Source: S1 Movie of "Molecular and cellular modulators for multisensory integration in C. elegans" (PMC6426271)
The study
The authors present C. elegans with an attractive bacterial food lawn and a repulsive odorant at the same time, and test which neurons and signalling molecules regulate the worms' decision to stay on or leave the food.

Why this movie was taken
It is the basic example of the behavioural assay, with wild-type animals. In the standard assay, 15–25 young adult hermaphrodites are left for 1 hour on a small round lawn of E. coli OP50 (about 1 cm across) on a 5 cm agar plate; then a 1 µl drop of the repellent 2-nonanone is placed 1–3 mm outside the lawn. Here the repellent is undiluted; the label "100% Nonanone" is at the lower left, over a round pale area just below the lawn. Single view in transmitted light, no fluorescent marker; worms appear dark. A clock in minutes is printed at the lower right (0 min in the first frame, 14 min in the last). No scale bar.

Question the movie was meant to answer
How do wild-type worms on a food lawn behave when a repellent is placed beside it, and how does their position relative to the lawn and the repellent change, if at all, over time?

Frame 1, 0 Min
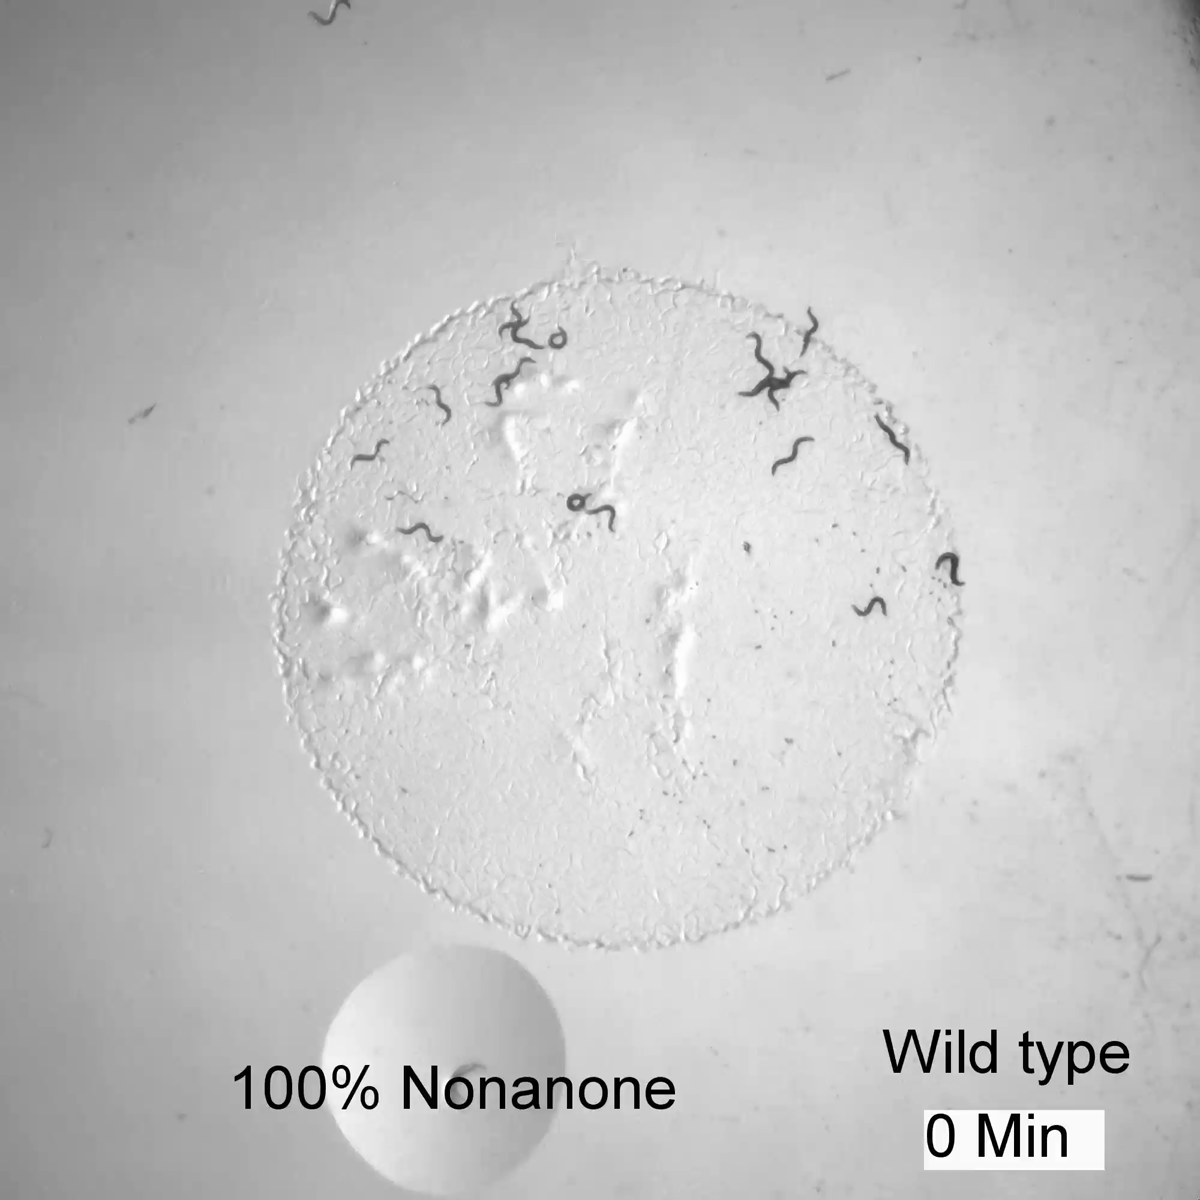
Wild-type hermaphrodites face a conflict here between a bacterial lawn worth staying on and a volatile repellent evaporating beside it. In C. elegans, food odours, contact with bacteria and feeding state favour slow, local movement that keeps animals on a lawn. 2-Nonanone is detected by two pairs of head sensory neurons with opposite effects: in other work ASH responds to rising odour and triggers bouts of turns, while AWB responds to falling odour and suppresses turning, so that runs down the gradient are prolonged (PMC5441874). Downstream interneurons and neuromodulators must weigh these signals against food, and the readout is whether each worm stays or leaves.

At 0 min food still holds nearly all the worms: they lie within the lawn or on its rim, one straddles the edge, and another is well outside on the far side. Yet they are unevenly spread. The half of the lawn facing the drop is almost empty, while the animals occupy the far half, some in touching groups and a few tightly curled, as in a sharp turn. Tracks and small dark specks, probably eggs, extend into the vacated half, suggesting that worms used it during the previous hour. They may already have retreated within the lawn in the moments after the drop was added, but without an earlier frame a chance uneven distribution remains possible.

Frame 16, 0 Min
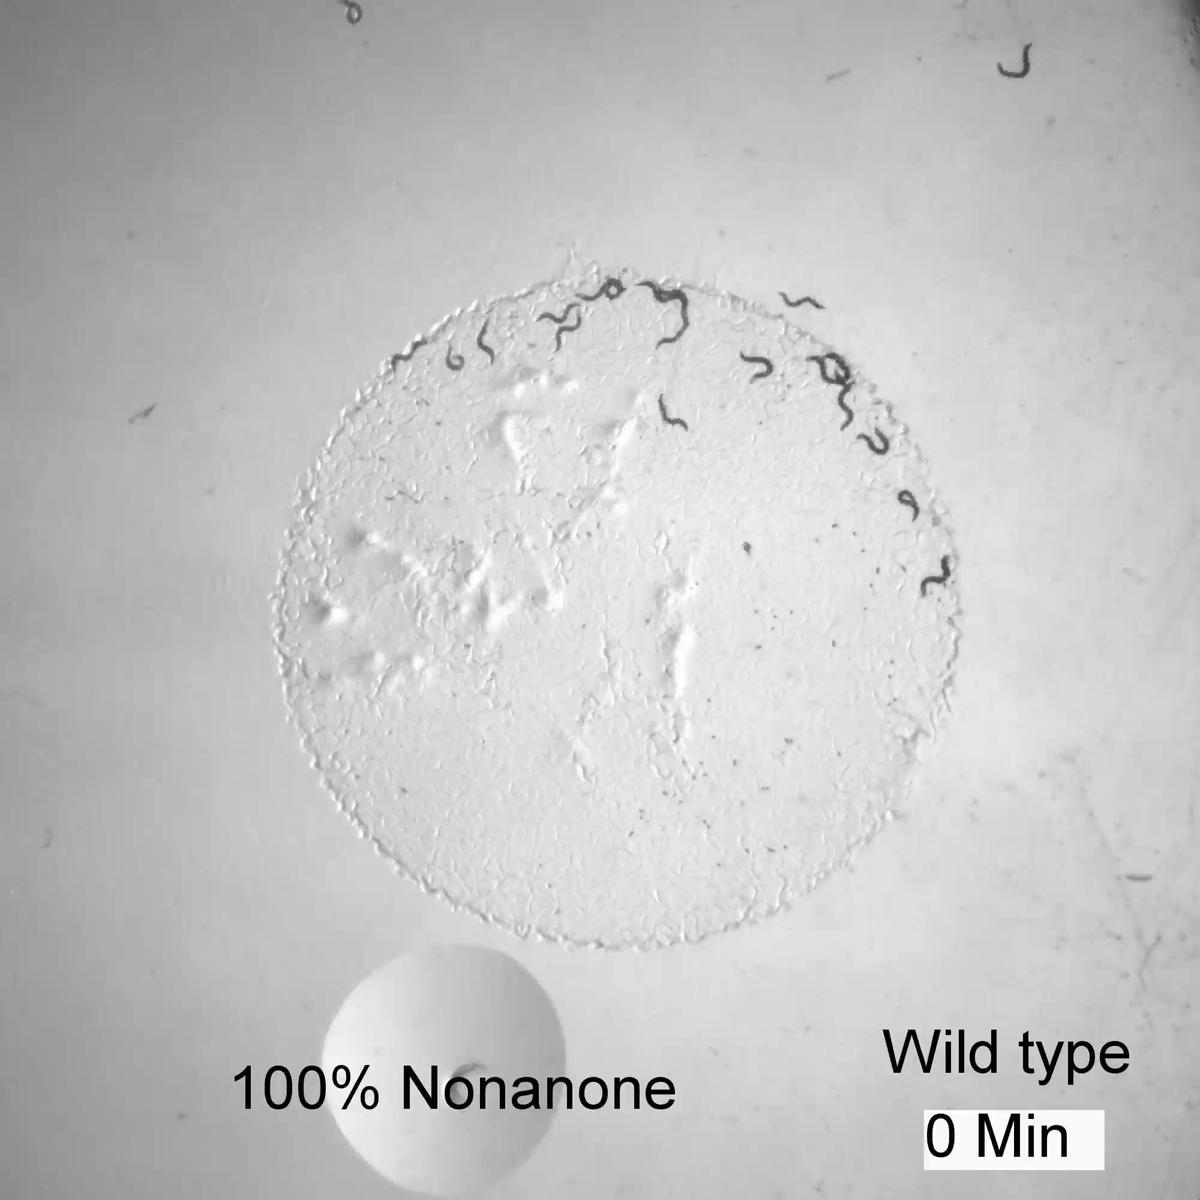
The worms are retreating from the repellent but mostly stopping where the food ends. Within the same clock minute, animals spread through the far half of the lawn have moved outward and now form an arc along the rim farthest from the drop; only one remains clearly in the interior. This directional shift supports the earlier suggestion that they were already retreating. Worms often favour thick lawn borders, but that alone would not explain why only the far rim is occupied.

AWB-driven avoidance probably biases their runs down the odour gradient, while losing contact with bacteria at the edge triggers reversals and turns that bring them back. Several rim animals are tightly bent or looped, consistent with such reorientation. The food boundary is thus still holding most of them, although one worm now lies just outside it. The other newly visible worm farther out entered from beyond the field, so it is not evidence of leaving during this interval.

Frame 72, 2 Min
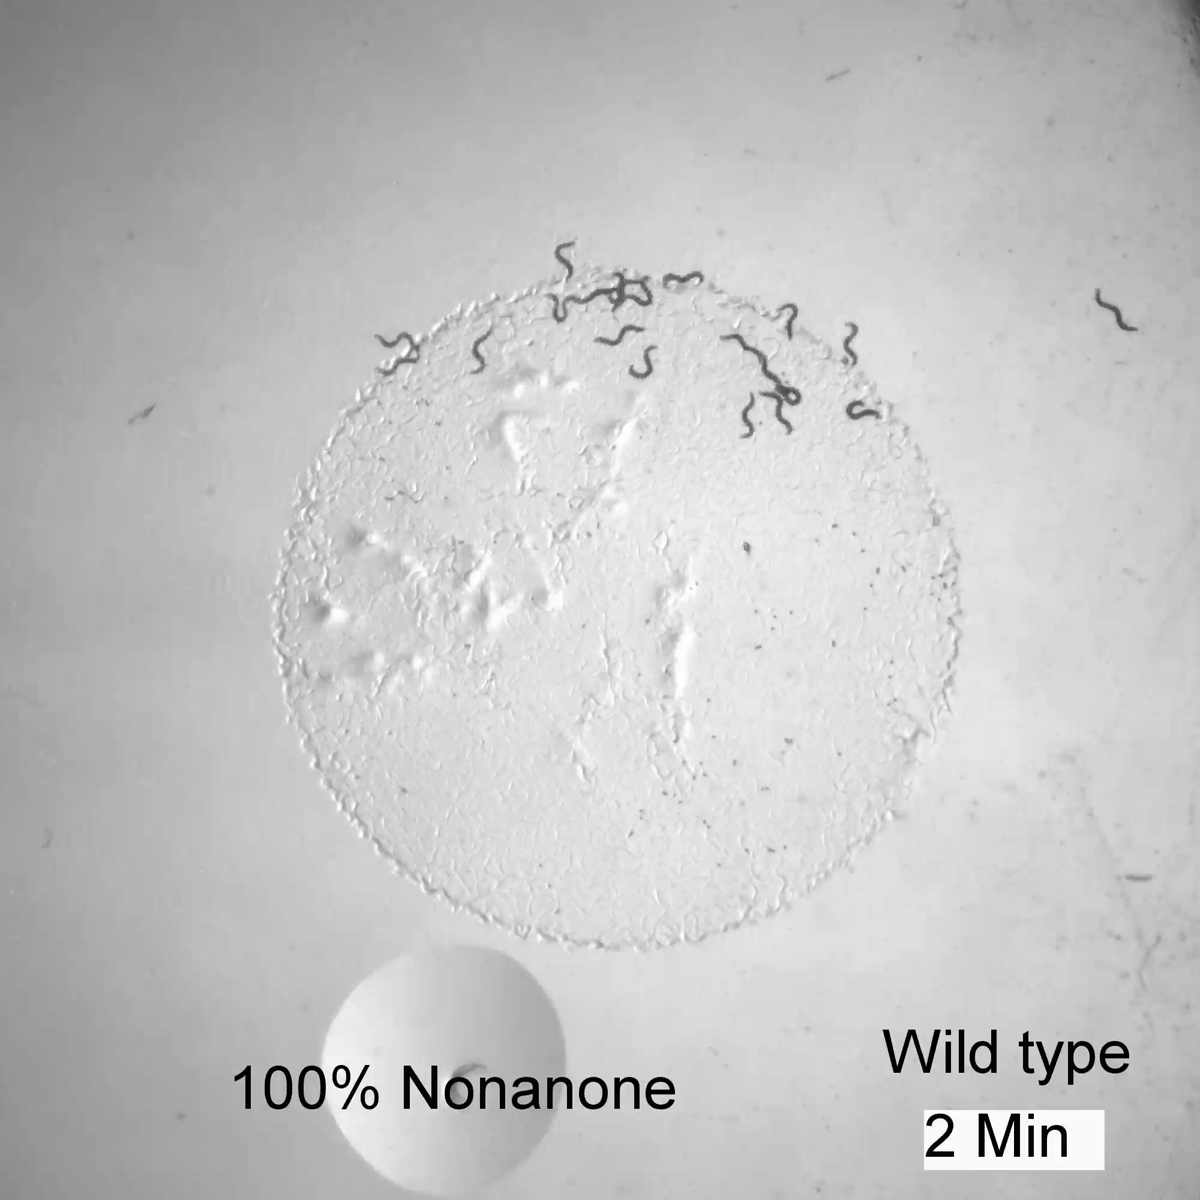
The worms are still avoiding the repellent while holding on to food, and they now gather in the part of the lawn that best satisfies both. Animals on the flank of the lawn have moved along the border toward its far side, so the occupied arc is shorter and no worm remains near mid-lawn. Continued avoidance, with AWB probably prolonging runs down the gradient, would explain this sideways shift, which border preference alone would not.

The border acts as a leaky barrier. The worm just outside it at 0 min appears to have returned, another stepped off the food on the nearer side and was back within about 15 s, and others straddle the rim or lie just beyond it. Several have turned back a few body lengths into the food, but none has entered the half facing the drop. Losing food contact and meeting stronger odour probably each trigger reorientation.

Food also draws worms in despite the odour. One animal entered from beyond the field on the side nearer the drop and crossed bare agar in about half a minute to reach the lawn rim, a path fitting attraction to bacterial odour, though chance could have brought it there. A second worm has entered on the opposite side and is still distant, so neither is a leaver from the lawn.

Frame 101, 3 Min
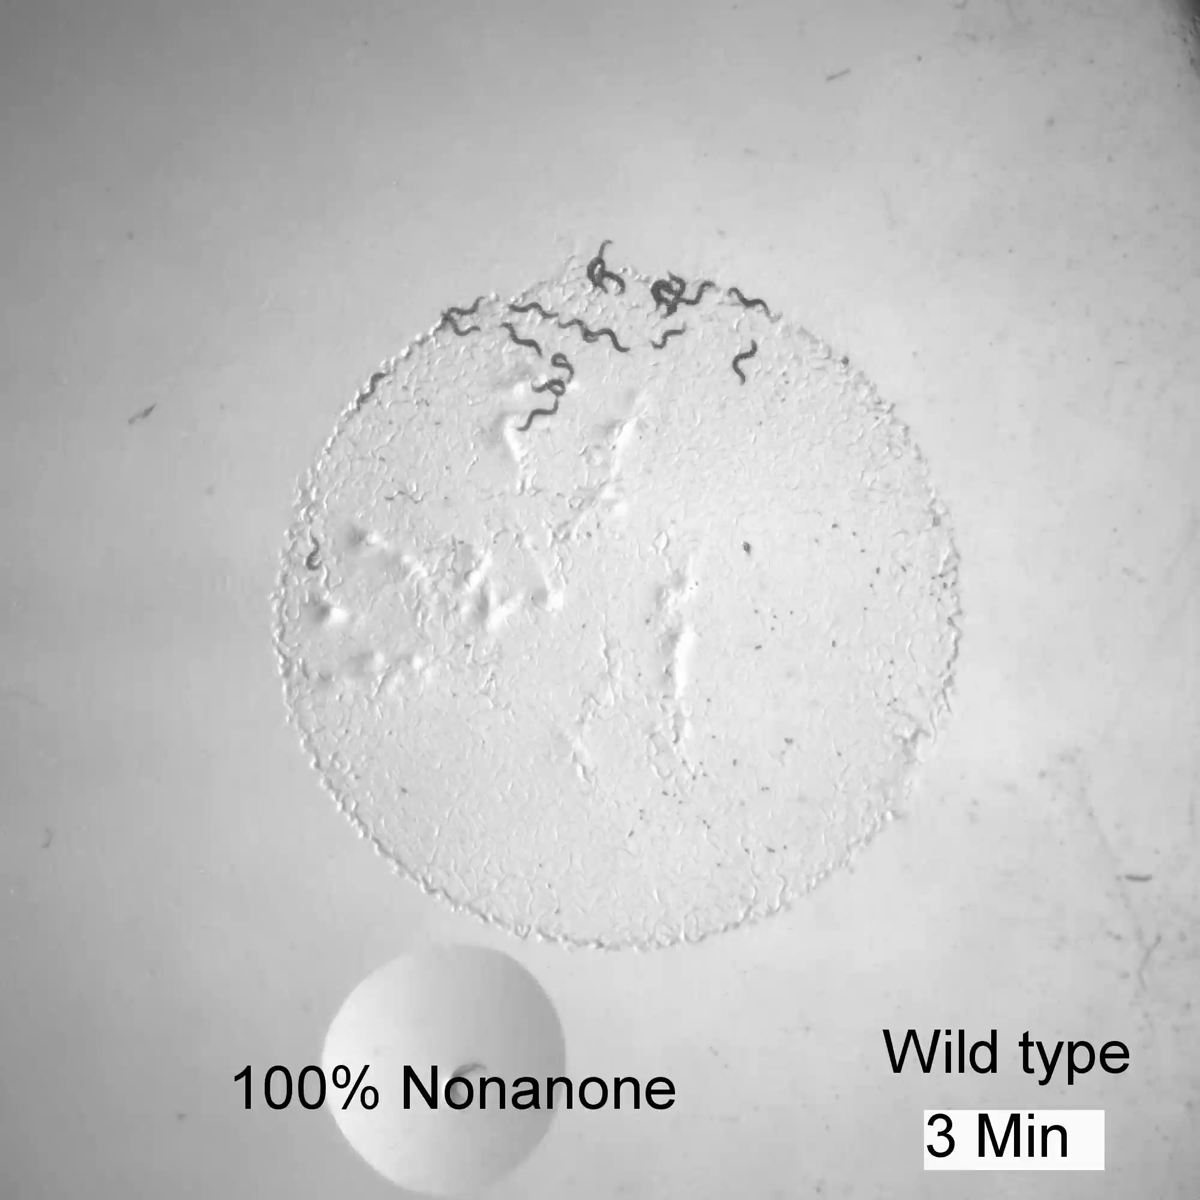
Food is winning for now: the worms keep probing beyond the lawn border but come back, so avoidance produces short excursions rather than departures. Several animals crossed onto bare agar during this minute, yet at 3 min nearly all are on food or touching the rim. The distant worm also crawled toward the lawn and probably rejoined it, which fits attraction to bacterial odour, though chance could also have brought it there.

The group is not simply pressing ever farther from the drop. The flank farther from it has emptied, several animals have turned a few body lengths inward, and one has travelled down the nearer flank almost to mid-lawn. This weakens my earlier reading of steady sideways steering. Repeated reversals and sharp turns, suggested by coiled bodies at the rim, probably confine the worms between lost food contact and stronger odour. Sensory adaptation or a flattening odour gradient might permit the inward forays, but the movie cannot separate these.

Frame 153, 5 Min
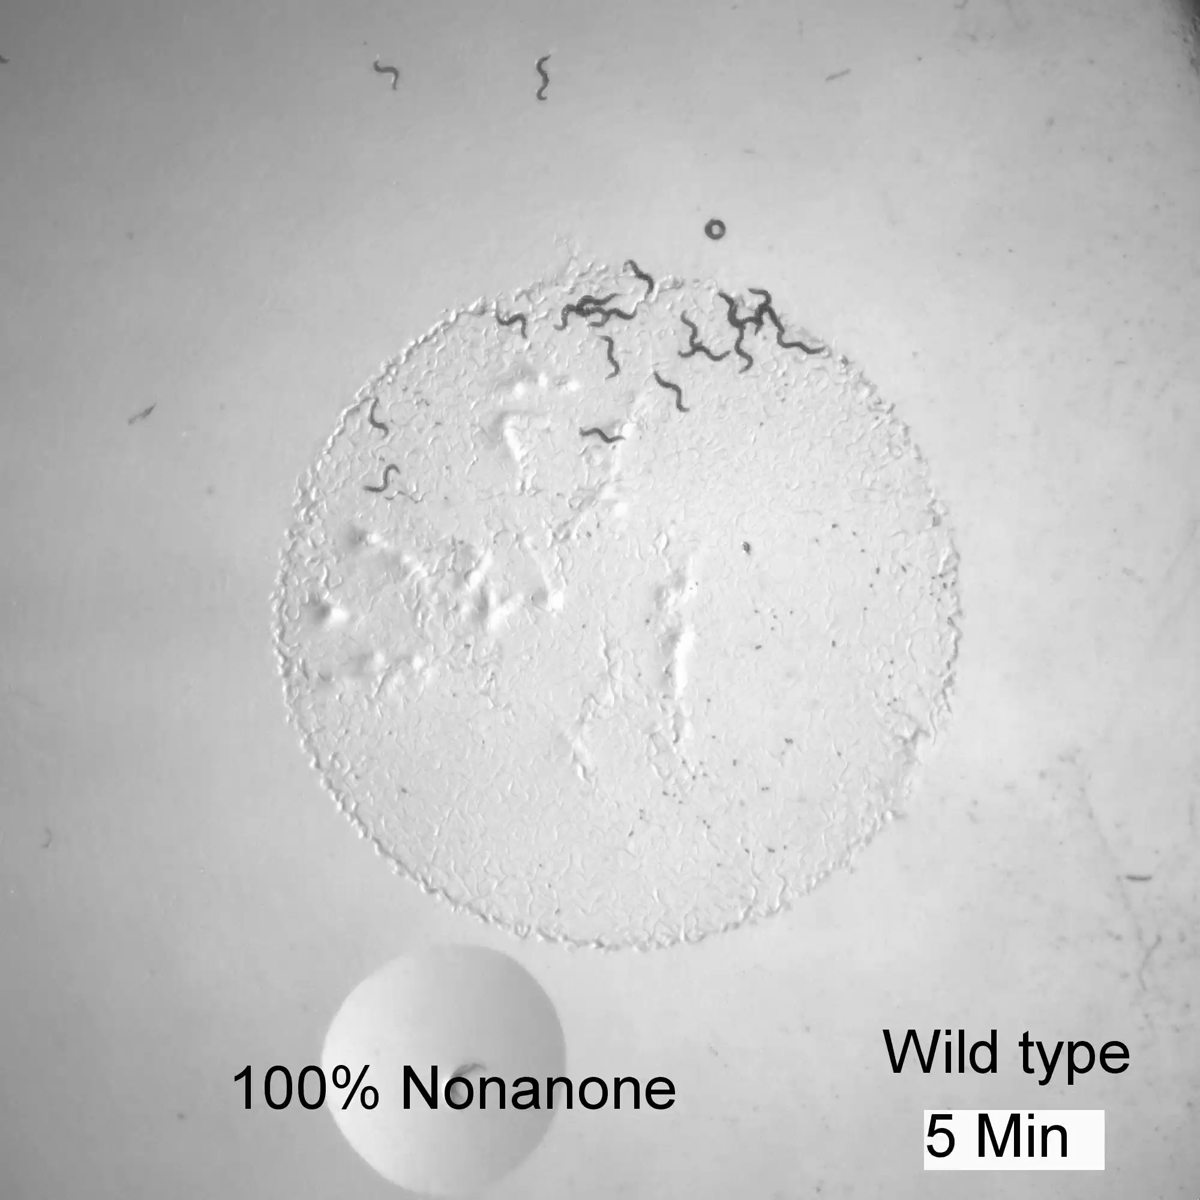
Avoidance is now starting to beat food retention in one worm, while most still stay on the lawn. Just before 4 min an animal crossed the far rim toward the nearer flank and crawled well out onto bare agar; it has stayed out for more than a minute and is one of the two distant worms at 5 min. The other distant worm came in from beyond the field during the last few seconds, and two more visitors passed along the field edge and left again without reaching the lawn. So only one of the distant animals is clearly a leaver from the food.

Worms at the border still mostly turn back. One crossed the far rim and has stayed curled in a ring at the same spot for about 12 s. That is longer than I would expect from a single omega turn, so it may be circling or pausing after losing bacterial contact rather than simply reorienting. Others crossed briefly and returned.

On the food, the group first spread along both flanks, then drew together again, with a dense cluster toward the flank farther from the drop. Inward forays, including one to about mid-lawn, reversed before the facing half. That argues against complete adaptation to the odour: rising concentration, probably sensed through ASH, still seems to turn worms back.

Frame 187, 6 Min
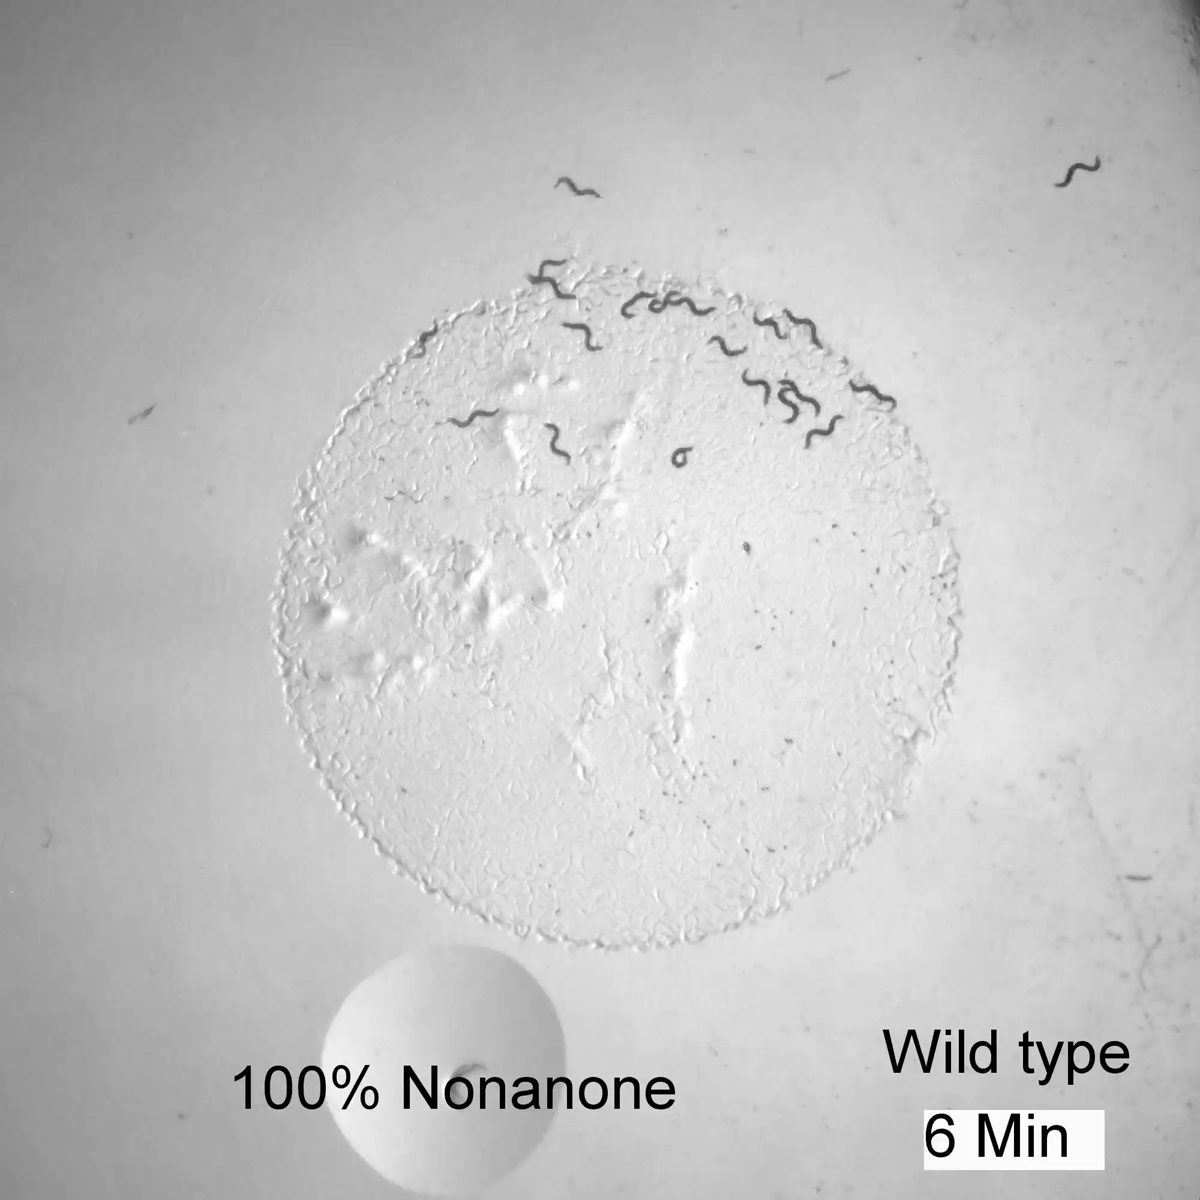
Avoidance has now carried two worms out of view and is carrying off a third, while retention still holds most of the others. The animal that had left the food near 4 min wandered on to the field edge and disappeared shortly after 5 min. About 10 s later another crossed the far rim and ran outward, reaching the field edge in roughly 25 s, a much more direct exit. Then an animal crossed the flank farther from the drop, curled into a ring just outside, and crawled many body lengths across bare agar, almost directly away from the repellent. The ring fits an omega turn. In other work the straight run that follows is what AWB sustains as odour falls (PMC5441874), so a turn at the border can launch a departure.

A coil can equally end in return. The worm that had been ringed outside the far rim uncurled after about 20 s and regained the lawn, and the distant visitor from beyond the field crawled straight in and joined the animals at the rim. One more worm is just outside the far rim at 6 min.

On the food, the group has loosened and extends along the flank farther from the drop. One worm reached about mid-lawn, curled and retreated, so the facing half stays empty and the odour probably remains aversive.

